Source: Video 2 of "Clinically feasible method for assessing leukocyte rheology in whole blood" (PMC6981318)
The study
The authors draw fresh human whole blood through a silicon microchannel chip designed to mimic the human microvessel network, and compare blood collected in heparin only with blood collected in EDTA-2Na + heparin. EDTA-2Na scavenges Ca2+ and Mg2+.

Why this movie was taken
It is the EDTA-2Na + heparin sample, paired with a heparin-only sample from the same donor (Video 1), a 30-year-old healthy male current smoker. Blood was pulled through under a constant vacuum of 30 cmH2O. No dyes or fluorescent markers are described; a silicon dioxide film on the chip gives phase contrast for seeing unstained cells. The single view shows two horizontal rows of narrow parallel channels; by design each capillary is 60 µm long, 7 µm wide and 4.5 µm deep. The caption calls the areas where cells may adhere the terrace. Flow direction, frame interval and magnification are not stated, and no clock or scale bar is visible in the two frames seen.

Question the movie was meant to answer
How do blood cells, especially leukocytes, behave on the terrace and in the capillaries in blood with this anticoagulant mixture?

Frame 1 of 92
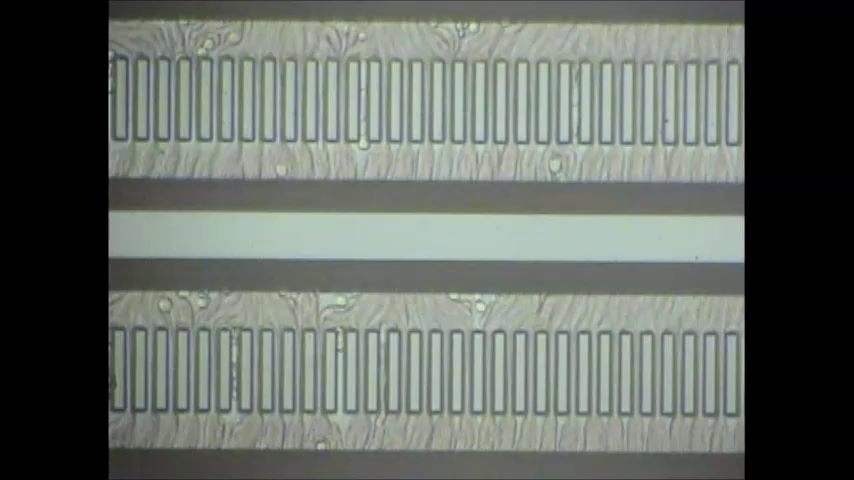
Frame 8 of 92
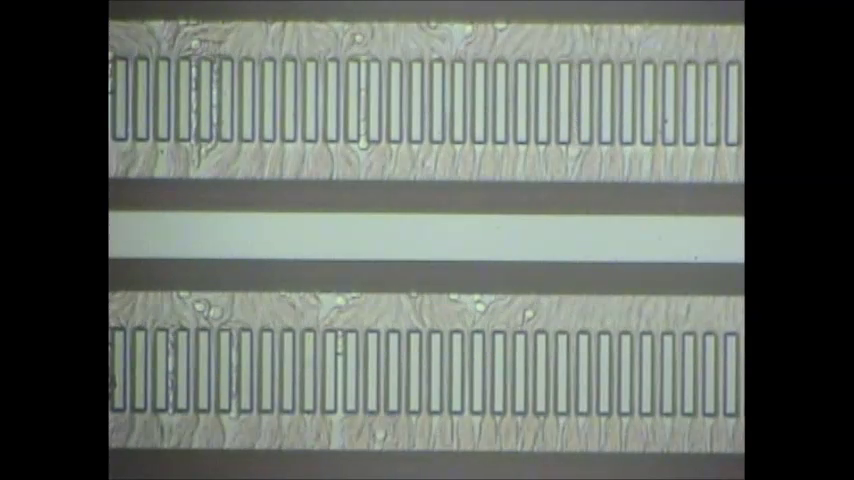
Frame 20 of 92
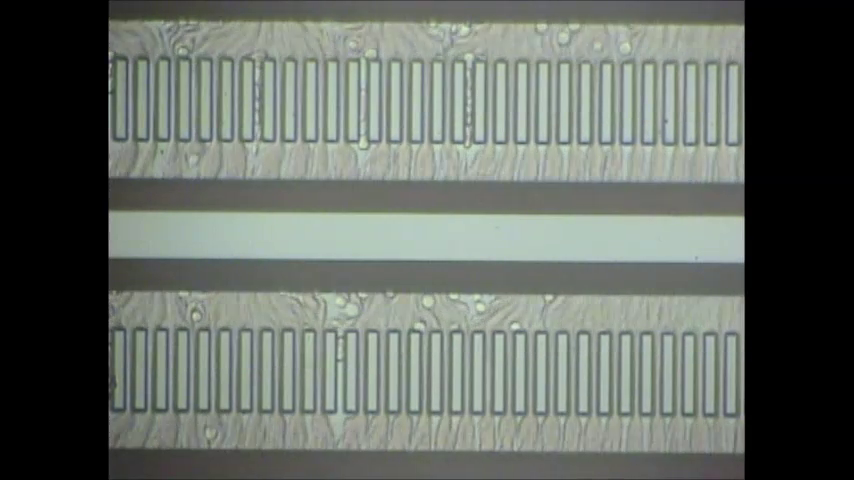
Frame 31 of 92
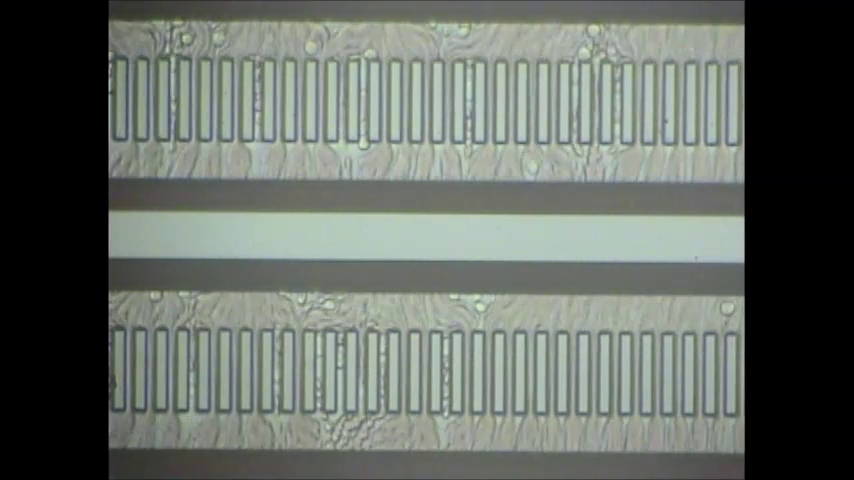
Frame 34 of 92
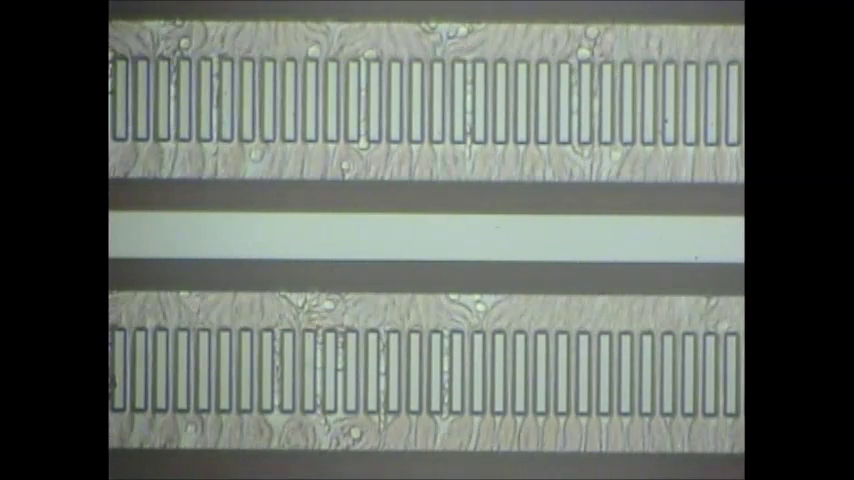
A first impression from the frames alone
A plug slides at a nearly steady, very low speed along a uniform lumen. Seen: the plug's front moves from the mouth region to the outlet over the whole movie, about 44 µm by the earlier measurement (about 0.4 µm per frame early and 0.55 late), while most leukocytes cross 60 µm in about 5-20 frames. Established: in a channel of constant cross-section, most deformation occurs at entry, and a passive cell should then move at a speed set by wall drag and pressure. Inference: slow sliding long after entry points to high wall friction, an oversized cell or aggregate pressing on the walls, or weak bonds breaking and reforming, rather than slow entry. The slight speed-up fits a seal that loosens or a cell that keeps elongating, but cells joining behind it should slow it, so the sign is informative.

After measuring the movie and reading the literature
A probable white cell creeps through a capillary
In one of 58 tiny channels, a plug that is probably a white cell kept sliding about ten times slower than other cells, and its pace rose and fell as nearby channels filled and cleared.

What could not be tested comes first: the cell is unlabelled, pressure is not measured, no time base is given, and one movie exists per condition. Mechanism is therefore inference.

One of 58 channels in this movie holds a plug that slides; one other holds a plug that stays put. The sliding front covers 61.6 px, about 45 µm, in 92 frames without a stop, with stage drift below a third of a pixel. All 48 other cell-train passages scored run at 4 px/frame or more, median 9, against 0.53-0.78 here.

Slow entry does not explain this: the pace held while the rear of the leading body cleared the mouth. Length alone is unlikely: two bodies of comparable or greater length in the adjacent channel moved five to eight times faster. A test across 48 passages found no length-speed relation, but it is crude. High wall resistance is the best inference. Tight contact, weak bonds and a local defect cannot be separated.

The first reader attributed the speed-up to a loosening seal or elongation. Speed in fact went 0.53, 0.74, 0.64, 0.78 px/frame while body length was constant through the first rise. It tracks traffic in nearby channels: detrended r is 0.86 for the adjacent pair, 0.38 at four to six channels and -0.08 at seven to ten, which argues against a pump fluctuation. Against it, the whole upper row also correlates (0.67), raw values are lower, the second rise starts before the adjacent channel fills, small cells join during the first rise, and there are only two episodes. I treat the link as suggestive.

The plug probably leaks. The one cell following it gains on it, 1.07 against 0.82 px/frame, and the gap shrinks. Fluid between must escape, most simply through the channel corners, as in simulated neutrophils (PMC3603890).

In the heparin movie 25 of 60 channels are plugged. Four contain clearly creeping features at 0.03-0.1 px/frame, one is marginal, and most of the rest are immobile. Whether EDTA causes the difference is untested.

The paper counts static leukocytes on stills and plots counts and passage times; Figs 2-6 and the text I read show no plug motion. Friction and leakage of confined cells are known, so this is a new case of a known kind. In practice, a still would probably class this sliding plug as static.

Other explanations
(a) Slow entry only (5%). For: the rear is at the mouth at first. Against: no speed change as entry finishes.
(b) Drag set by chain length alone (15%). For: small cells join and a tail forms. Against: speed rises as they join; 2 comparable bodies next door are 5-8 times faster. Across 48 passages length and speed are not related (rho = -0.15, p = 0.31), but lengths there are crude, speeds are capped and trains mix red cells, so this null is weak.
(c) Seal loosening or elongation as main cause of the speed changes (15%). For: net gain of about 45%, and leakage. Against: the slowdown in frames 46-64 and constant body length in frames 16-33. Change of leak with time is untested.
(d) Local defect or debris in this channel (20% as contributor). For: 1 of 58 channels; the following cell is slow too. Against: no visible narrowing. The following cell is behind the plug, so its slowness decides nothing.
(e) Pump or whole-field fluctuation (20%). For: total occupancy correlates in the lower row (0.75 detrended) and the upper row (0.67). Against: distance decay to -0.08 at 7-10 channels.
(f) Weak bonds breaking and re-forming (25%, overlaps with the best explanation). No stop-and-go at 0.1-0.2 px, so any turnover is averaged; EDTA makes divalent-dependent integrin bonds less likely (established knowledge).
(g) Drift or splice (<1%), a check.

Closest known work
Nearest: PMC3603890 (opened passages), simulation of a neutrophil in a rectangular constriction. Same: plasma leaks through corner gutters and lowers the driving pressure. Differs: moderate constriction, no long lumen, no neighbours. Left as new: one measured slow slide of a probable leukocyte in whole blood, and a suggestive link to nearby channel traffic.
PMC4585905 (opened passages): stiffness and surface friction together set tumour-cell passage. Differs: cancer cells trapped between posts.
PMC4711060 (opened passages): leukocyte entry time into a 6 x 9 µm channel. Differs: entry, not sliding.
PMC4657056 (opened passages): microgels in narrow capillaries, friction and gap leakage. Differs: synthetic gels, tapered channels.
PMC6255798, PMC4756608, PMC10385109, PMC5234697: search abstracts only. In 9 searches of open papers none described plug speed following neighbour occupancy.

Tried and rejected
Drift or splice: rejected. Elongation during the first speed-up: rejected by constant length. The "catcher" track jumped between features and is unused. Rear tracking switched features near frame 70; only later rear data are used. The second-cell fit uses frames 79-92. The occupancy detector cannot see persistent plugs (lane 0 reads empty) but detects the trains visible in kymographs. Train length against speed: no relation, weak test. Upper row as negative control: came out partly positive (0.67 detrended), so locality is not proven. My first count of about 20 plugged channels in Video 1 is corrected to 25 of 60. One Video 1 window at 0.146 px/frame (upper x=724) stands alone among static windows and is not counted.

